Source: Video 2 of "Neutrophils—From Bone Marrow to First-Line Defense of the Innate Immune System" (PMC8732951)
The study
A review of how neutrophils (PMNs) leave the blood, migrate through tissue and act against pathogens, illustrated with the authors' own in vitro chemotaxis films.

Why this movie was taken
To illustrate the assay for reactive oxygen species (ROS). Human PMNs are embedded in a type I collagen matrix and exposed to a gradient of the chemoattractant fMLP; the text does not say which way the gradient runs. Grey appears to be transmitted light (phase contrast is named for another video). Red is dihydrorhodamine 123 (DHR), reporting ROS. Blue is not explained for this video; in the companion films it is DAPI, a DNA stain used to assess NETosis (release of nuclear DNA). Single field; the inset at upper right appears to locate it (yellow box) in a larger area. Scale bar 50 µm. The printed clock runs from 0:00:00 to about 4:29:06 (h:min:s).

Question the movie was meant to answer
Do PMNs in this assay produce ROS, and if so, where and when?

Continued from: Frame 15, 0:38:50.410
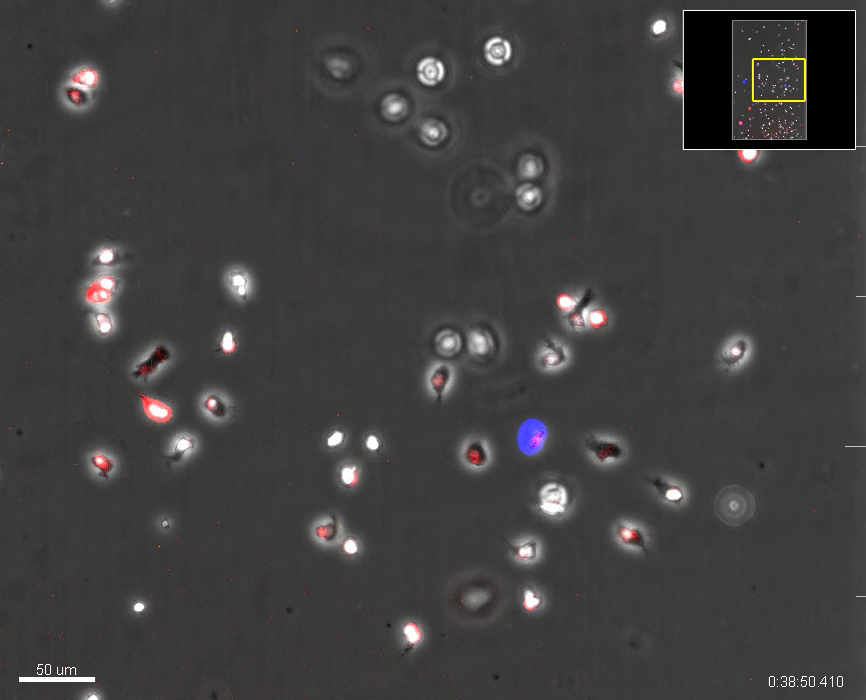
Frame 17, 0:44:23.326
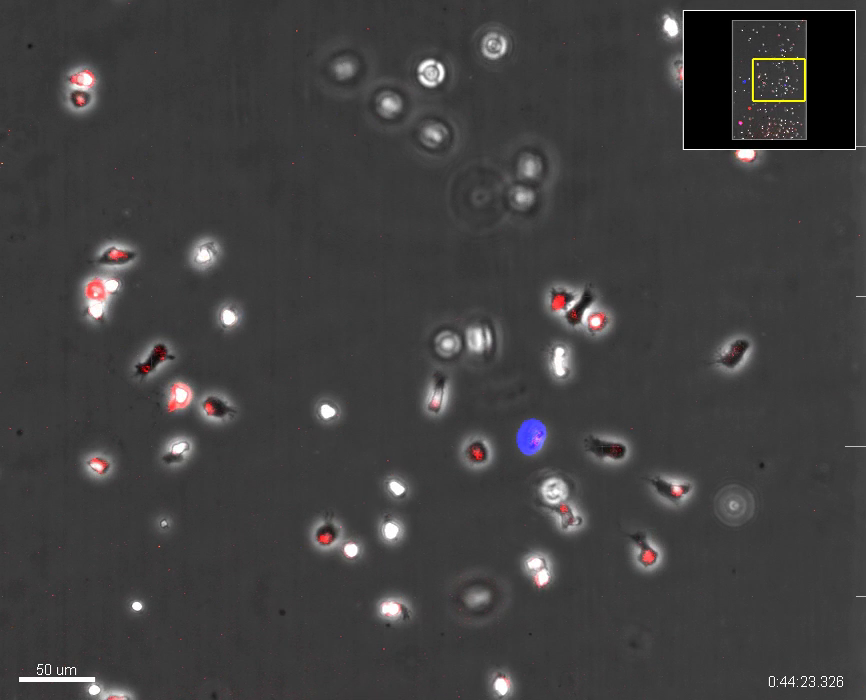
Migration is waning, and the neutrophils are sorting into two behaviours: compact cells that travel and flattened, dark, DHR-positive cells that mostly hold their place. About a quarter of the neutrophils now move more than 5 µm in one frame interval, against roughly 60% in the first quarter of an hour. The three leading cells of the former file, all compact with little visible DHR, scatter about 20, 35 and 45 µm apart from where they were. Several flattened cells, including two beside the DNA-stained cell and the strongest cell's stretched neighbour, barely move. They are probably gripping collagen or the chamber surface through integrins. In other work, integrin signalling with fMLP can trigger a respiratory burst (PMC8589351), but masking in compact cells still biases this comparison.

The split is not absolute: on the right, a DHR-rich cell spreads, then re-forms its tail on the opposite side and moves about 15 µm, apparently reversing polarity.

The neutrophil overlapping the ringed body crawls out compact and then flattens, revealing DHR, which again fits masking. Two lower cells meet and stay touching. Headings remain mixed. The DNA-stained cell has lost nearly all its DHR, though its DNA stain remains strong and confined.

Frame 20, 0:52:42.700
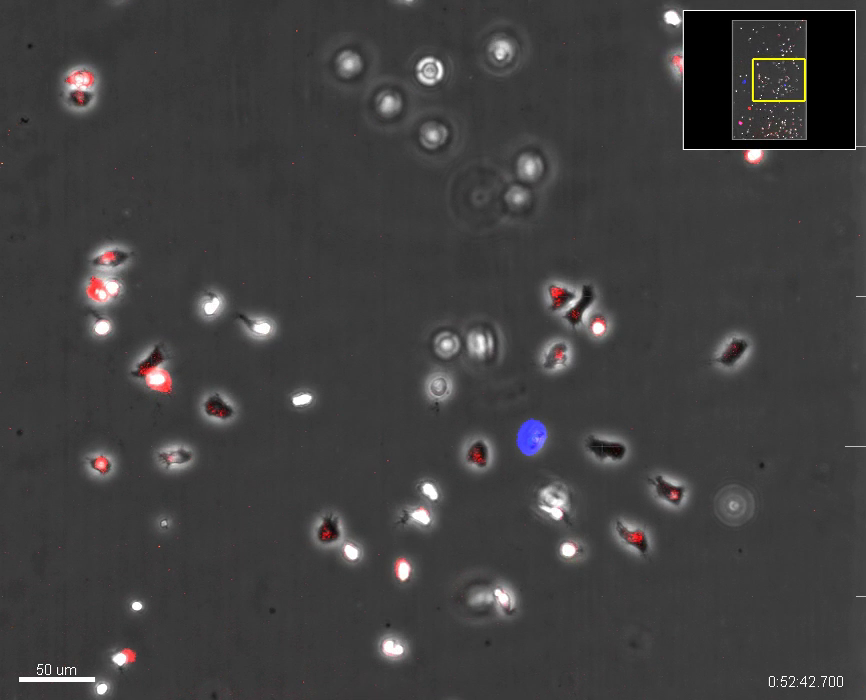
The split between travelling compact cells and anchored flattened ones mostly holds, but one flattened neutrophil abruptly changes state. The elongated cell below the central ringed pair darkened and showed grainy DHR. It is then a pale, round body without visible DHR, with a small dark remnant just below. It may have detached and shifted depth, or begun to die with leaking contents; the absence of DNA stain argues against an already permeable nucleus.

Other flattened cells stay in place, and their DHR looks increasingly granular, consistent with product held in organelles. The compact cell above the DNA-stained one flattens and reveals central DHR, again fitting masking.

The strongest DHR-positive cell reverses, moving about 18 µm back against its flattened neighbour with its tail behind. One compact DHR-poor cell drifts rightward, then returns leftward about 40 µm, while the lower touching pair separates. Such reversals argue against steady directed migration. In the DNA-stained cell DHR is no longer detectable, although its DNA stain is undiminished, so a dead cell does not keep this product as a permanent record.

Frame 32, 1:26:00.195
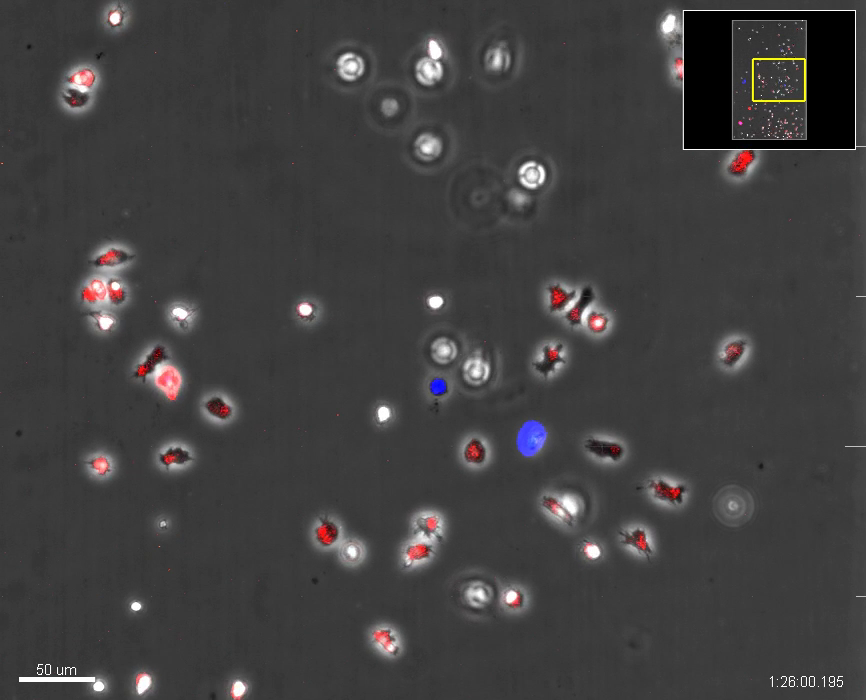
DHR oxidation climbs to its highest level here while migration dies away and one neutrophil dies. Total DHR signal in the field rises about 1.6-fold, peaking near 1:23, as the share of cells moving more than 5 µm per interval falls from about a quarter to a tenth. DHR strengthens in several anchored, flattened cells, including one low on the left whose spread shape changes little, so masking alone cannot explain it and oxidation is probably continuing. Two lower central cells and another below them flatten and expose DHR. Meanwhile a compact, DHR-poor cell leaves that cluster, covering about 60 µm at 3-4 µm/min.

The pale body below the central ringed pair first darkens, takes up faint DNA stain by 1:03:48 and is strongly stained by 1:09:21, then stays compact, about 11 µm across. Its membrane evidently became permeable, which settles the earlier choice in favour of death over a shift in depth. Its visible DHR was gone before the stain entered; rhodamine 123 probably leaked out as mitochondrial potential failed. Without swelling or DNA spreading, a necrosis-like death fits better than completed NETosis. The older stained cell is unchanged.

The compact neighbour of the left flattened cell has turned pale and ringed, from defocus or perhaps early death.

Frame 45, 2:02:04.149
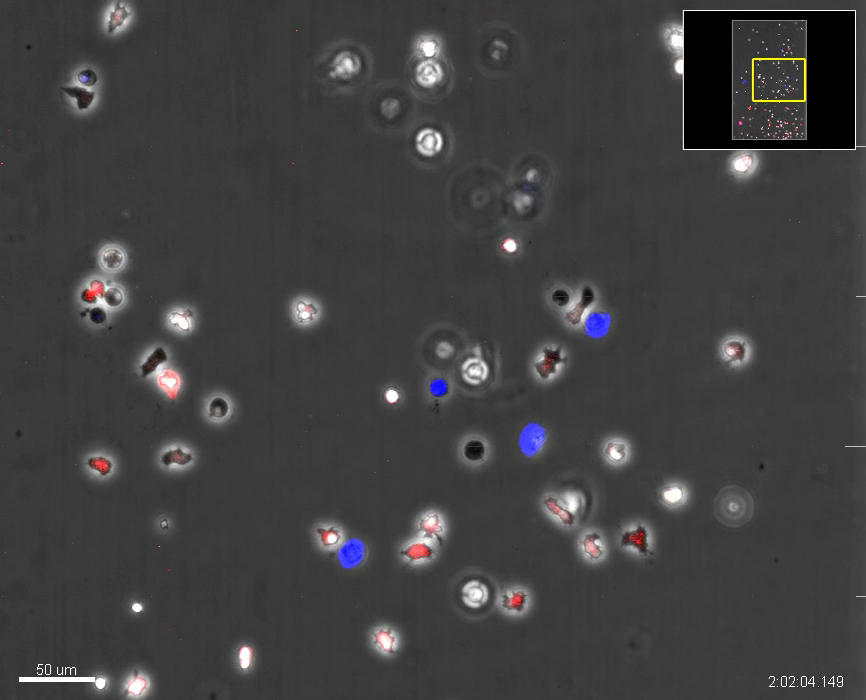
Death is now spreading through the anchored neutrophils in a frequently repeated order: loss of DHR with rounding, darkening, then DNA stain in some. The pale neighbour of the low left flattened cell takes up stain by 1:37, so its ringed look was early death, not defocus. In the right-hand trio, one cell loses DHR by 1:37 and stains by 1:45. Others, including a cell beside the first DNA-stained one, become round, dark and DHR-free but remain unstained; two on the left show only faint stain. Product probably escapes as mitochondrial potential or membrane integrity fails, before the dye reaches DNA.

Total DHR falls to about a third of its peak, but not evenly: cells high in the field lose it first, while several low in the field stay bright with DHR.

The two strongly stained newcomers expand to about 17-19 µm, unlike the compact earlier death. Chromatin decondensation, an early step in NETosis, is therefore plausible, although neither visibly releases DNA and lytic swelling could look similar.

Some flattened cells also lose DHR before rounding, so the signal is not a permanent record; bleaching may contribute. Migration has almost stopped: from about 1:35 only an occasional compact cell moves, one covering about 60 µm over the whole interval.

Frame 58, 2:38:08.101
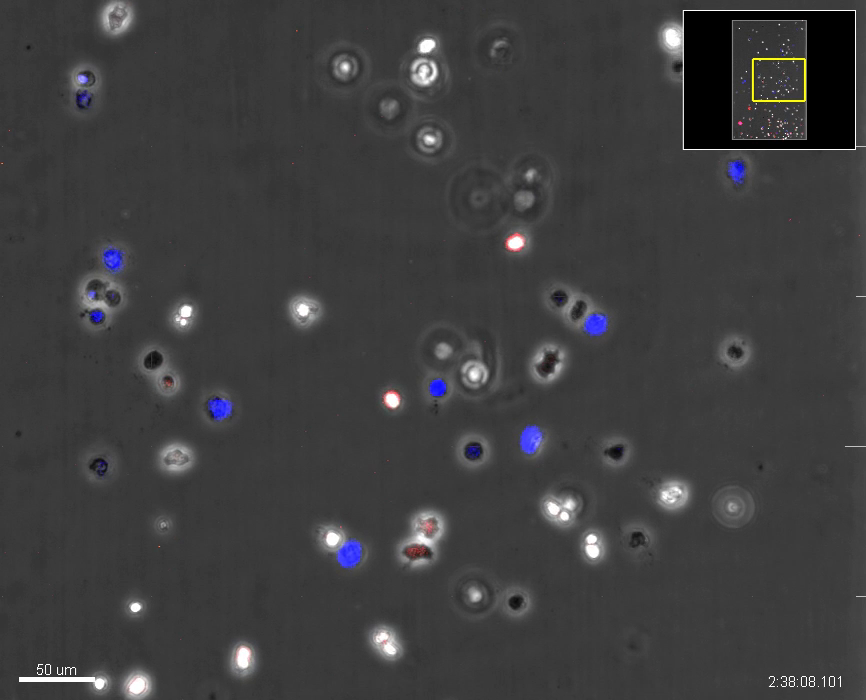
The neutrophils have all but stopped migrating, and their oxidation signal collapses as death spreads. The strongest DHR-positive cell fails abruptly: bright and rimmed with DHR at 2:18, it is dim and shrunken by 2:21, yet still holds DHR, which then drains away over the next quarter of an hour without dye entry. Here dense cytoplasm, or water, was apparently lost before the oxidised product. The low left flattened cell follows the commoner order: its DHR dims, it rounds and pales by 2:30, and it darkens with faint DNA stain by 2:38. DHR-rich cells on the lower right round up and end dark and DHR-free but unstained.

Dye entry varies in timing. The cell above the left trio stains by 2:07, while a cell already dark at 2:02 stains strongly only around 2:32. Both reach roughly 16-18 µm, but their stain stays confined, so decondensation remains possible and NET release is not shown.

Two compact central cells gain a clear DHR rim, peaking around 2:30-2:40 without spreading, which suggests late oxidation. The touching lower central pair keeps weaker DHR. Several other compact cells become beaded clusters without clear DHR, possibly apoptotic blebbing, so more than one form of death may be involved.

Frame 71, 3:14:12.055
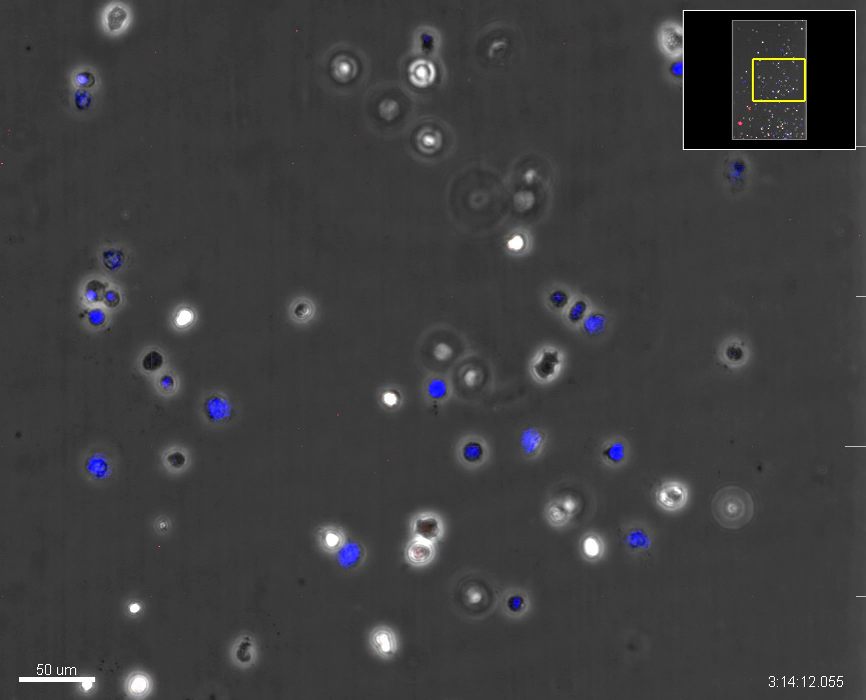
The remaining neutrophils are shutting down almost in place, and cells that were dark and DHR-free are now becoming permeable. Two on the lower right take up DNA stain by 2:43, the low left cell brightens strongly, and the dark pair in the right-hand trio stains by about 3:03. The shrunken remnant of the strongest DHR-positive cell takes up dye from about 2:46 while a trace of DHR remains, so DHR need not vanish completely before dye enters.

Oxidation signal almost disappears. Both compact central cells lose their DHR rims by about 3:10, yet stay bright and unstained, so losing the signal does not by itself mark death; export, bleaching or reduced oxidation could explain it. In the touching pair the lower cell rounds and pales by 3:03 as DHR fades in both. A cell at the lower left edge flattens and shows a DHR patch again from about 2:55, then rounds and loses it by 3:14.

The beaded cells smooth into single bodies, so apoptotic fragmentation now looks less likely; reversible blebbing or swelling fits better. Stain weakens in several older dead cells, perhaps through bleaching or DNA degradation or loss. No DNA strands or clouds appear, so NET release remains undemonstrated.

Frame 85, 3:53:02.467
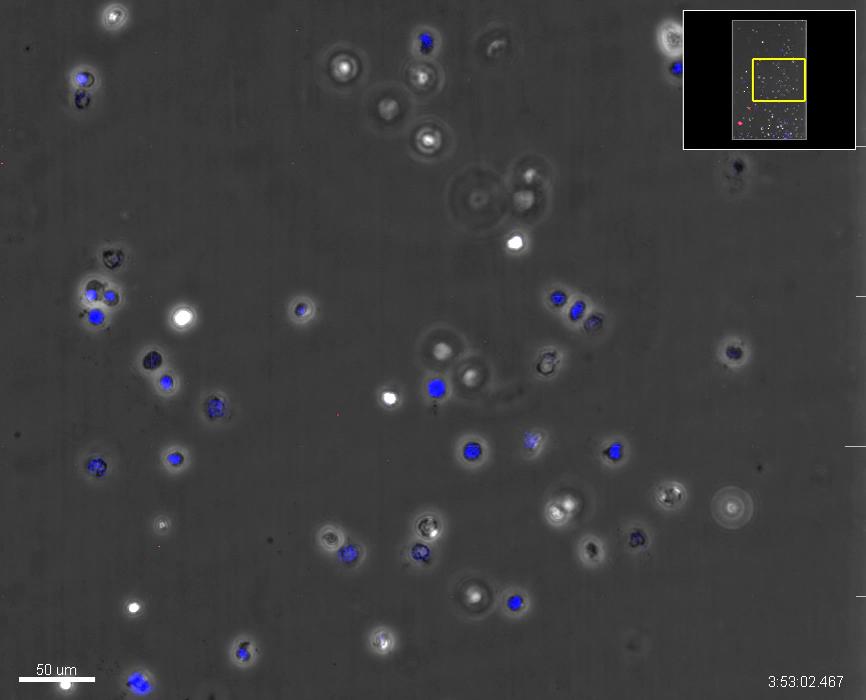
Cell death continues, and several neutrophils now lose their brightness in phase contrast abruptly, as expected when dense cytoplasm escapes or is diluted through a failing membrane. In the touching pair, the lower cell is bright at 3:33, dark by 3:39 and faintly DNA-stained by 3:47; its partner then dims too. A neutrophil at the lower left edge darkens by 3:19 and stains strongly by 3:28. Others dim but remain unstained, so dye entry still lags variably. Several older dark cells also become permeable.

DHR is essentially gone. One compact cell at the lower edge still shifts about 15 µm, and a few bright compact cells persist.

DNA stain fades markedly in several expanded cells, including the third of the right-hand trio, yet the compact cell stained since 1:09 stays strong. This weakens uniform bleaching as the explanation, though saturation could hide some fading. Loosened chromatin may be degraded or lost from the expanded cells, but no extracellular DNA appears, so NET release is still not shown.

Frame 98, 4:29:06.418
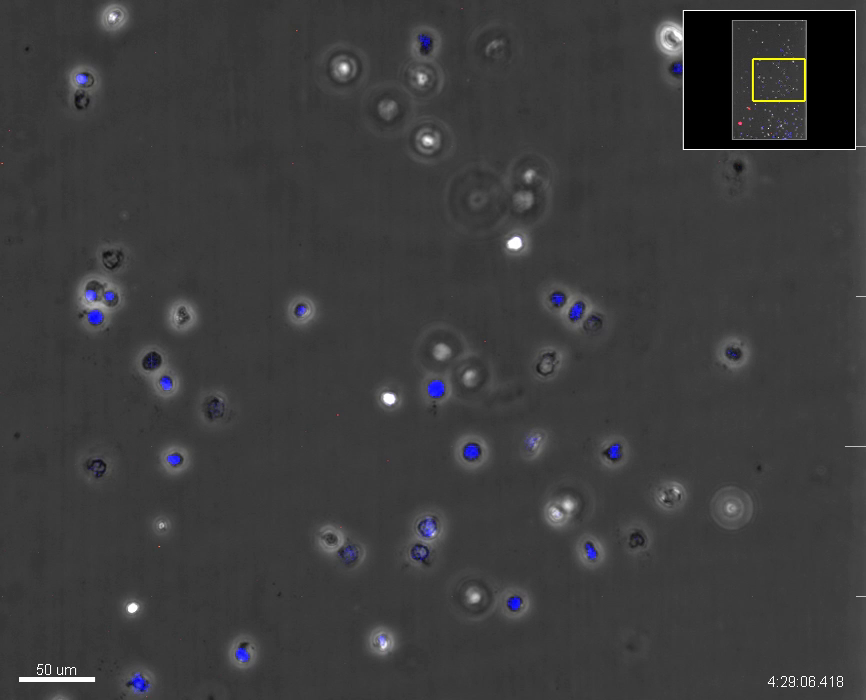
Most of the remaining intact neutrophils are failing one by one, with no detectable DHR oxidation signal left. The bright cell right of the left trio stays intact until 4:23, then loses its phase brightness by 4:29, before any dye enters. This fits sudden membrane failure with loss of dense cytoplasm. A lower right cell already dim at 3:53 stains clearly by 4:04-4:09, the lower central pair's upper cell stains over the same period, and the bright cell below them gains faint stain. A few compact cells still hold out; the two central ones that carried late DHR rims remain bright and unstained.

DNA stain fades in several expanded corpses, yet stays strong in many compact nuclei, again suggesting DNA degradation or loss rather than bleaching alone. No strands or clouds appear, so NET release was never demonstrated here. One compact cell still shifts across the lower edge.

Overall, visible DHR peaked after most migration had ended, with the cells anchored and spread, and fell mostly before or during dying, so late darkness is not proof that ROS was absent. Without an fMLP-free control, neither the ROS nor the deaths can be pinned on fMLP; light damage may contribute, and ultraviolet light can itself oxidise DHR (PMC5368967).

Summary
Neutrophils in collagen with fMLP crawl by polarised actin assembly and rear contraction. NADPH oxidase and peroxidases can oxidise DHR into a partly retained fluorescent product. Until about 0:17 roughly 60% of the in-focus cells moved more than 5 µm per frame interval, at up to about 17 µm/min, repeatedly rounding, tailing and reversing without a consistent shared heading. That share fell to a quarter by 0:40-0:52, a tenth by 1:05 and almost none by 1:35. Some cells already carried DHR signal, and more showed it as they flattened (0:13:52, 0:33:17). DHR rose again after 0:52 and peaked near 1:23, mostly in anchored, granular, spread cells.

One neutrophil lost DHR near 0:53 and took up the presumed DNA dye by 1:04. Between about 1:31 and 2:38 many cells lost DHR, rounded and darkened, and some became permeable. DHR was almost absent by 3:14. At 4:29 many corpses carried confined DNA stain, but no strands or clouds appeared. A companion film of the same cells shows a spread, DNA-stained structure roughly 60 µm long just outside this field from the start, so spread DNA of that kind should have been visible here. A few compact cells remained bright and unstained.

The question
Partly. Neutrophils oxidised DHR inside cells, both while crawling (0:13:52, 0:33:17) and when anchored and flattened (1:26:00). New oxidation is best supported by a compact cell gaining signal at 0:24:58, by anchored cells brightening before 1:26 with little shape change, and by two compact cells gaining DHR rims at 2:04-2:38.

Total DHR peaked at about 1:23 and had fallen to about a tenth by 2:38. Position mattered: the lower third of the field peaked later (1:40), and cells lower down kept DHR longer. The overview inset shows the same order, with cells below the field brightest at about 1:45, and an early diffuse DHR haze there that spread into the field and faded by 0:40. In this group's published version of the assay the reservoirs lie left and right of the channel (PMC8589351). If that holds here, this order runs along the channel rather than along the fMLP gradient.

When each cell produced ROS stays uncertain. DHR product accumulates, relocates and leaks, and is masked by the glare of compact cells. Ultraviolet light can also oxidise DHR directly, although microscopy of neutrophils still detects their ROS (PMC5368967). Without an fMLP-free or oxidase-inhibited control, the movie cannot attribute the signal to fMLP.

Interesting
1. DHR loss usually precedes dye entry, often by three-quarters of an hour. Mitochondrial potential may fail before the membrane admits the dye. The order is well supported; the cause is a guess. The strongest cell is an exception, shrinking first and keeping a trace of DHR as dye entered, and the cell already dead at the start lost its DHR by 0:53, so leakage or bleaching matters too. Film a potential dye, a non-leaking ROS probe and an impermeant DNA dye together, at varied light doses.

2. DNA stain fades in expanded corpses but persists in compact nuclei. The first stained cell, about 20 µm wide at the start, is only faintly stained at 4:29, while the compact one stained since 1:09 remains strong. Loosened chromatin may be degraded or lost. I am moderately sure of the difference, less of its meaning. Test with DNase inhibition, histone citrullination and elastase staining, and bleaching controls.

3. Most anchored, DHR-rich cells die, yet two compact cells gain and lose DHR and survive. Adhesion may sustain oxidase activity that hastens death, but oxidation alone evidently does not commit a cell to die within this film. Confidence is low: masking biases the comparison, and some compact cells died too. Track individual cells with confocal imaging while blocking β2 integrins or NADPH oxidase.

